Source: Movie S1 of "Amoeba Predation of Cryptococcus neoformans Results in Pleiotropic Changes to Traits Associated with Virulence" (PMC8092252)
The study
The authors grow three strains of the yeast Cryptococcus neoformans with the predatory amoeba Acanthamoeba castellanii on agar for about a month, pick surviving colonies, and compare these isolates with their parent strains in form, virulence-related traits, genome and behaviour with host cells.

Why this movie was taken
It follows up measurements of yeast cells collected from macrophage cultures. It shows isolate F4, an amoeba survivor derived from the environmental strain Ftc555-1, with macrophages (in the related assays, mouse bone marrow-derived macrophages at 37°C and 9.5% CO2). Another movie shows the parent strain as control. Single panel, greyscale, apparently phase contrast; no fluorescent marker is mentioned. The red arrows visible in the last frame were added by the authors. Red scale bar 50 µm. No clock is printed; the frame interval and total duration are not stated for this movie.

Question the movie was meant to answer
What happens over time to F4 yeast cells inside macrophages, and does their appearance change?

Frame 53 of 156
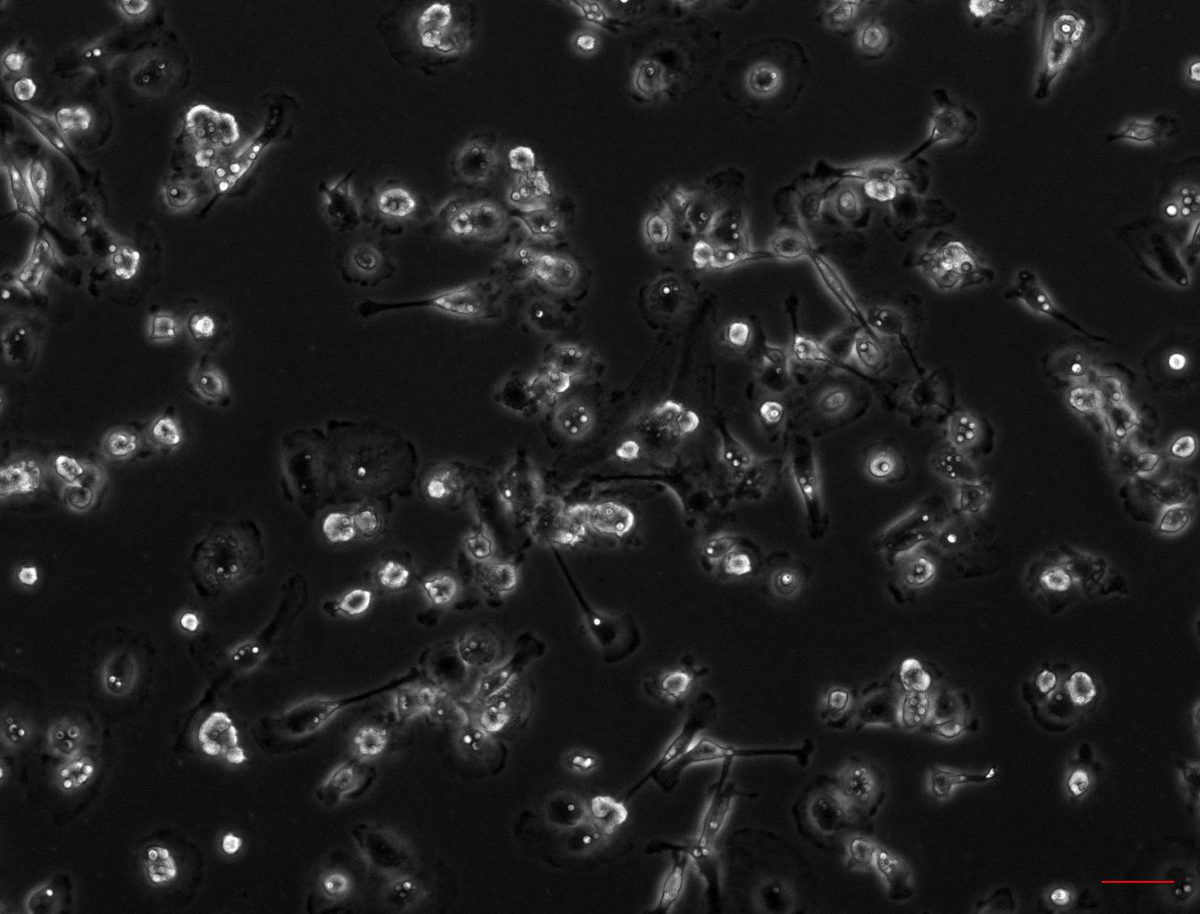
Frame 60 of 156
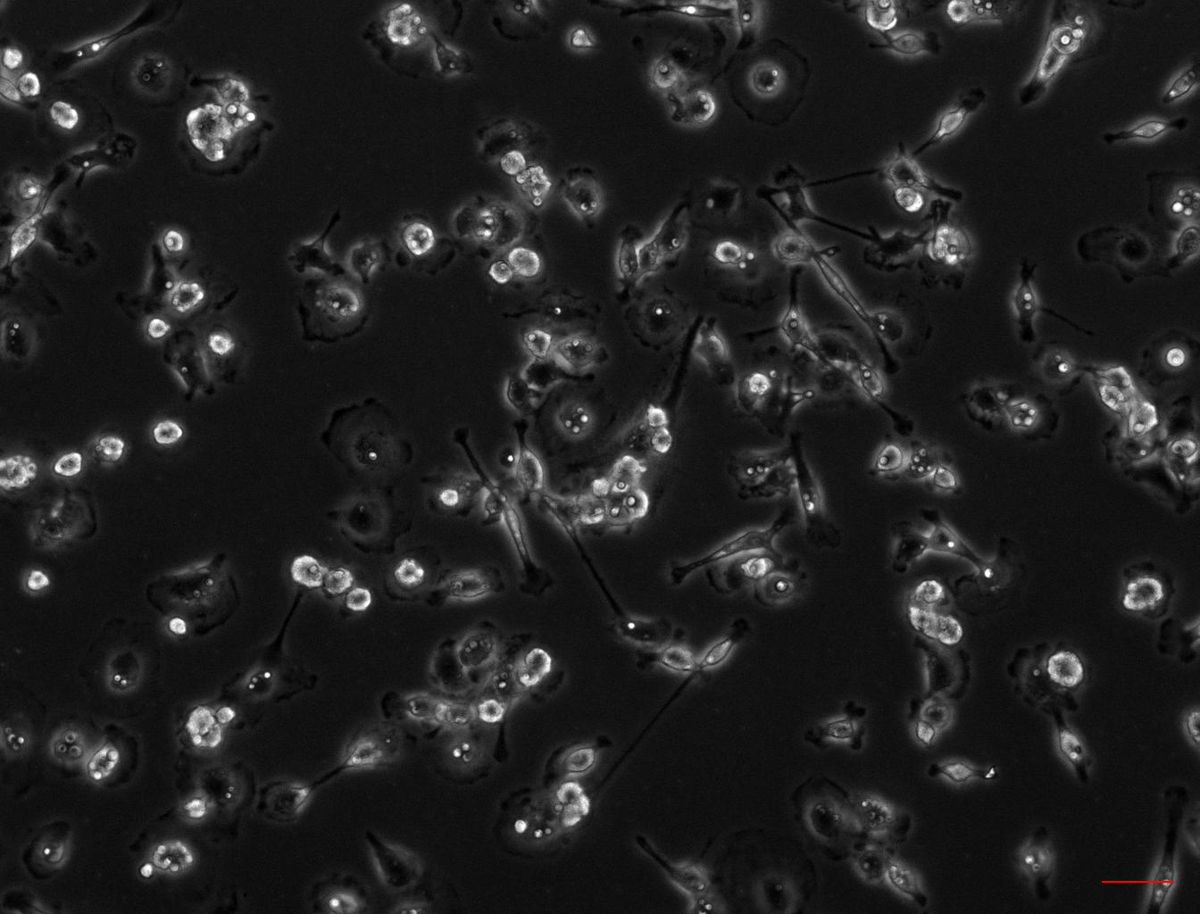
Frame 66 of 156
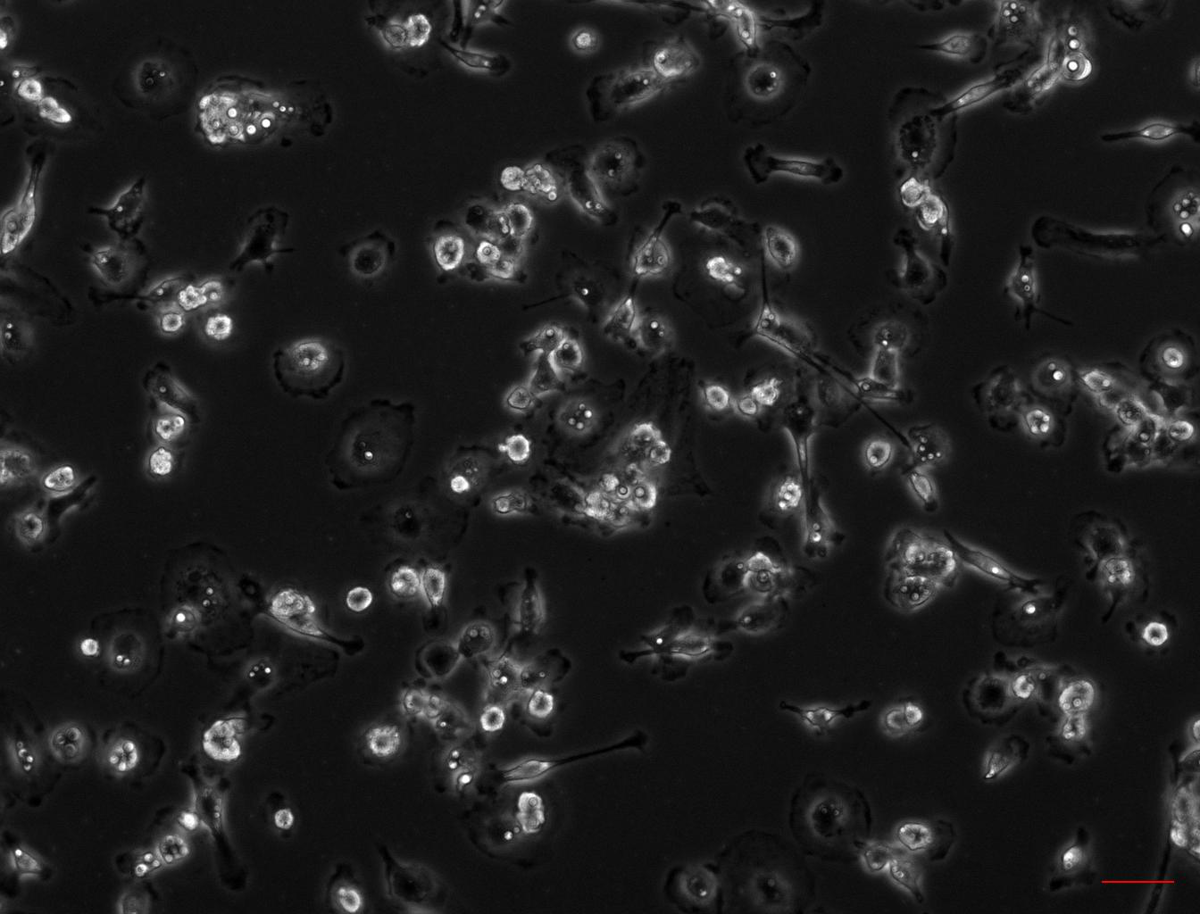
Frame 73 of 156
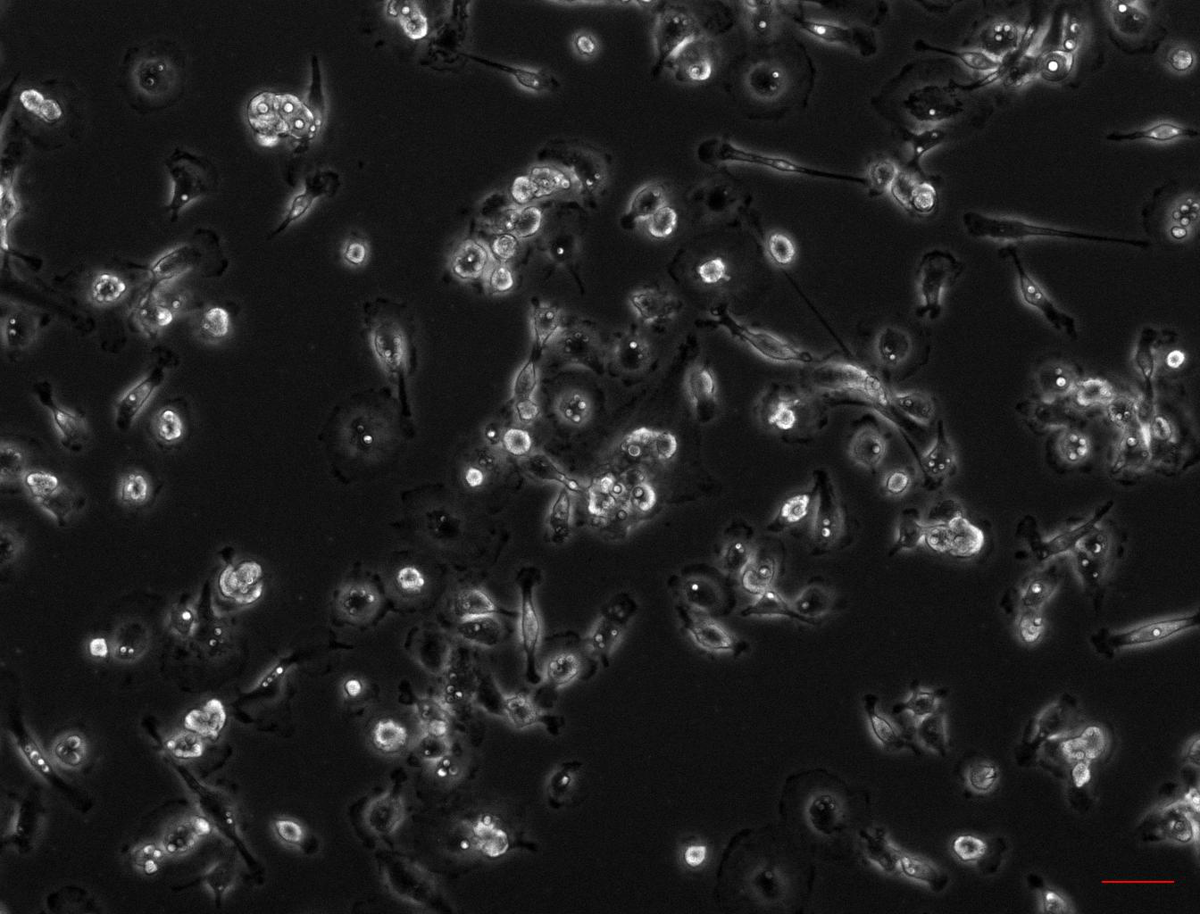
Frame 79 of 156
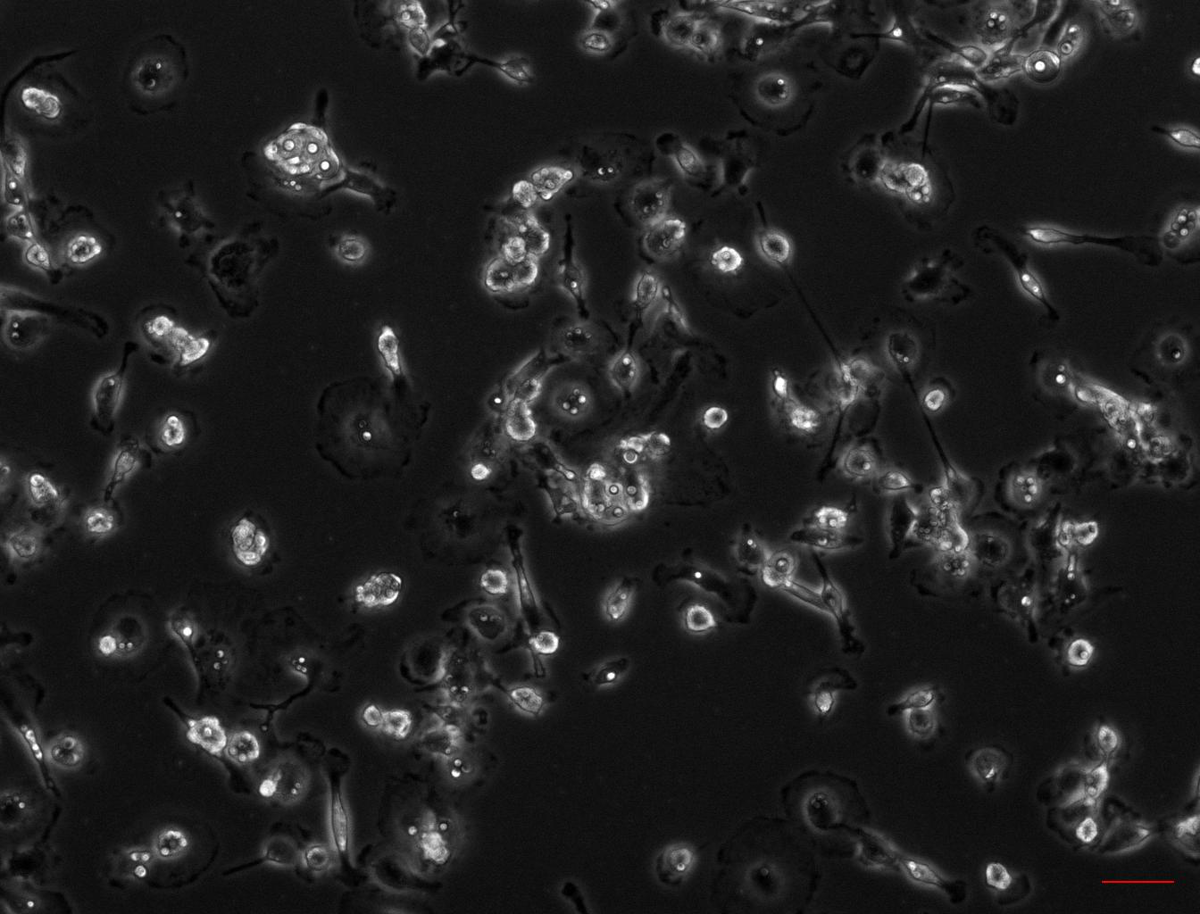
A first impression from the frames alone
A wide surround is already present while the yeast core is still of ordinary size, and the core grows later. Frames: by the earlier measurements, the far host's body sits in a smooth ring about 20 µm across when its core is about 5.3 µm, and the core reaches about 9 µm by the end. The central ringed body starts at about 4 µm and ends near 7.5 µm. Core and surround stay together while the hosts change shape. Knowledge: Cryptococcus capsule can enlarge inside phagocytes, and phagosomes can swell. Inference: capsule or phagosome expansion may come before cell-body growth, so that enlargement proceeds in two steps. The background predicts a change in appearance but says nothing about this order.

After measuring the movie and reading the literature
Clear zone widens around swallowed yeast, order varies
In four hand-picked F4 yeast followed inside macrophages, a wide clear zone (probably capsule) formed around each one, but it clearly came before growth of the yeast body in only one of the four, so a fixed two-step order is not shown.

A yeast inside a macrophage can grow in its body or thicken its sugar capsule. The first reader proposed that in isolate F4 the surround widens first and the body grows later. What the zone is made of cannot be tested here: there is no capsule label, membrane marker, focus series or clock. I followed four hand-picked bodies in three hosts, and the order failed as a rule: it is clear in one of four, possible in one, mixed in one and contradicted in one.

The wide zone itself is real in four of four. In the far host, from about frame 64, a bright core sits in a smooth translucent zone inside a crescent of displaced cytoplasm. In the upper-left host one zone bulges outwards at frames 94-98. The parent-strain control has cores with a 95th percentile of 4.5 µm and no such zone by eye in the frames viewed; zone size was not measured there.

The reading of frame 52 is wrong in detail. The ring about 20 µm across is the host's outer rim; the clear zone within is about 13 µm across. The far host's core had already risen from about 3.8 to 4.9 µm before then, stayed flat at frames 34-51, and climbed to 8.3-8.7 µm by frames 136-153. Its zone went from roughly 5 to 6.5 to 9 µm in radius by frames 64-72, then scattered without trend. Widening early and growth later is thus partly visible, but the two overlap.

In the central host the core doubled from 3.8 to 7.6 µm with no wide zone at first and about 11 µm radius at the end: growth together. In the upper-left host, the right body had a wide zone by frames 68-80 with a core near 5.4 µm that reached only 6.6 µm. Its neighbour grew from about 6 to 11 µm, mostly after its zone was plain, but early zone tracings go up and down and identity is uncertain at frames 98-112.

Capsule is the likeliest identity, by inference: F4 cells lysed from macrophages have wide India ink-excluding capsules (Fig. S1), and F4 capsules in minimal medium have a median near 8 µm (Fig. 4C). A fluid-filled phagosome is not excluded.

The paper reports that F3-F6 enlarge capsule and body and uses this movie for cell enlargement, without an order. The nearest earlier result, PMC3102711, describes capsule enlargement with macrophages and amoebae at days 2-6 and larger cell bodies after 8 days. What is left is a small single-cell example with variable coupling.

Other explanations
Fluid-filled phagosome or vacuole as the main cause of the zone (about 20%): for, macrophages can form vacuoles with Cryptococcus (PMC1988836, title and opening only) and phase contrast cannot tell fluid from capsule; against, the core stays centred in the far host and Fig. S1 shows capsules after lysis. A membrane snug around a growing capsule is compatible with both.
Phase halo or focus alone (about 5%): for, halos and fringes surround every bright core and misled the tracer, and core width changes with focus; against, the zone reaches 9-12 µm and displaces host cytoplasm.
Host rim mistaken for the surround (about 90% for the 20 µm ring at f52): shown by the clear zone inside it.
Strict capsule-first, body-later order for these bodies (about 10%): for, upper-left right body, and partly upper-left left; against, central body grows in step, far host core has already risen from about 3.8 to 4.9 before f52.
Visibility bias: the zone is seen only against bright rounded cytoplasm, so onset can be misdated in any body.
Mixing of bodies: low in the far host, moderate in the upper-left host at f98-112.

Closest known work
Nearest, PMC3102711 (opened): capsules enlarge with macrophages, amoebae and their extracts at days 2-6, with an increase in cell body volume noted after 8 days though overall volume was not significantly different; phosphatidylcholine triggers capsule enlargement 'with the subsequent formation of giant cells'. Same order at population level. What is left as new: single-cell tracks in living macrophages, 4 bodies, with variable order.
PMC8092252 (opened, source): end-point enlargement of both; no timing.
PMC3168503 (opened): in Galleria total size rises at all times tested through both body and capsule; giant cells at day 6.
PMC5959073 (opened; abstract): capsule can enlarge without body change; body growth is normally accompanied by capsule increase; capsule grows in the first hours in the host.
PMC2887474, PMC5959062, PMC4757829 (openings only): not opened, no claim on timing.

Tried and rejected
Automatic boundary tracing locked on the core halo or host edges in many frames; a larger inner limit helped only in part and stayed non-monotonic in the upper-left left and central bodies. Template tracking lost both central bodies and swapped neighbours in the upper-left host; hand positions used. The 20 µm ring at f52 as yeast surround: rejected as host rim. Far-host slope in the first window: not relied on, inflated by outliers (a check against). Population census in F4: bright rounded bodies contaminate the upper tail; the control's few large detections (maximum 8.3-10.4 µm at f45-176) were checked only at f173-179, where the 8.3 µm one is a bright angular body without a zone. Lower-left clusters: too crowded to follow.

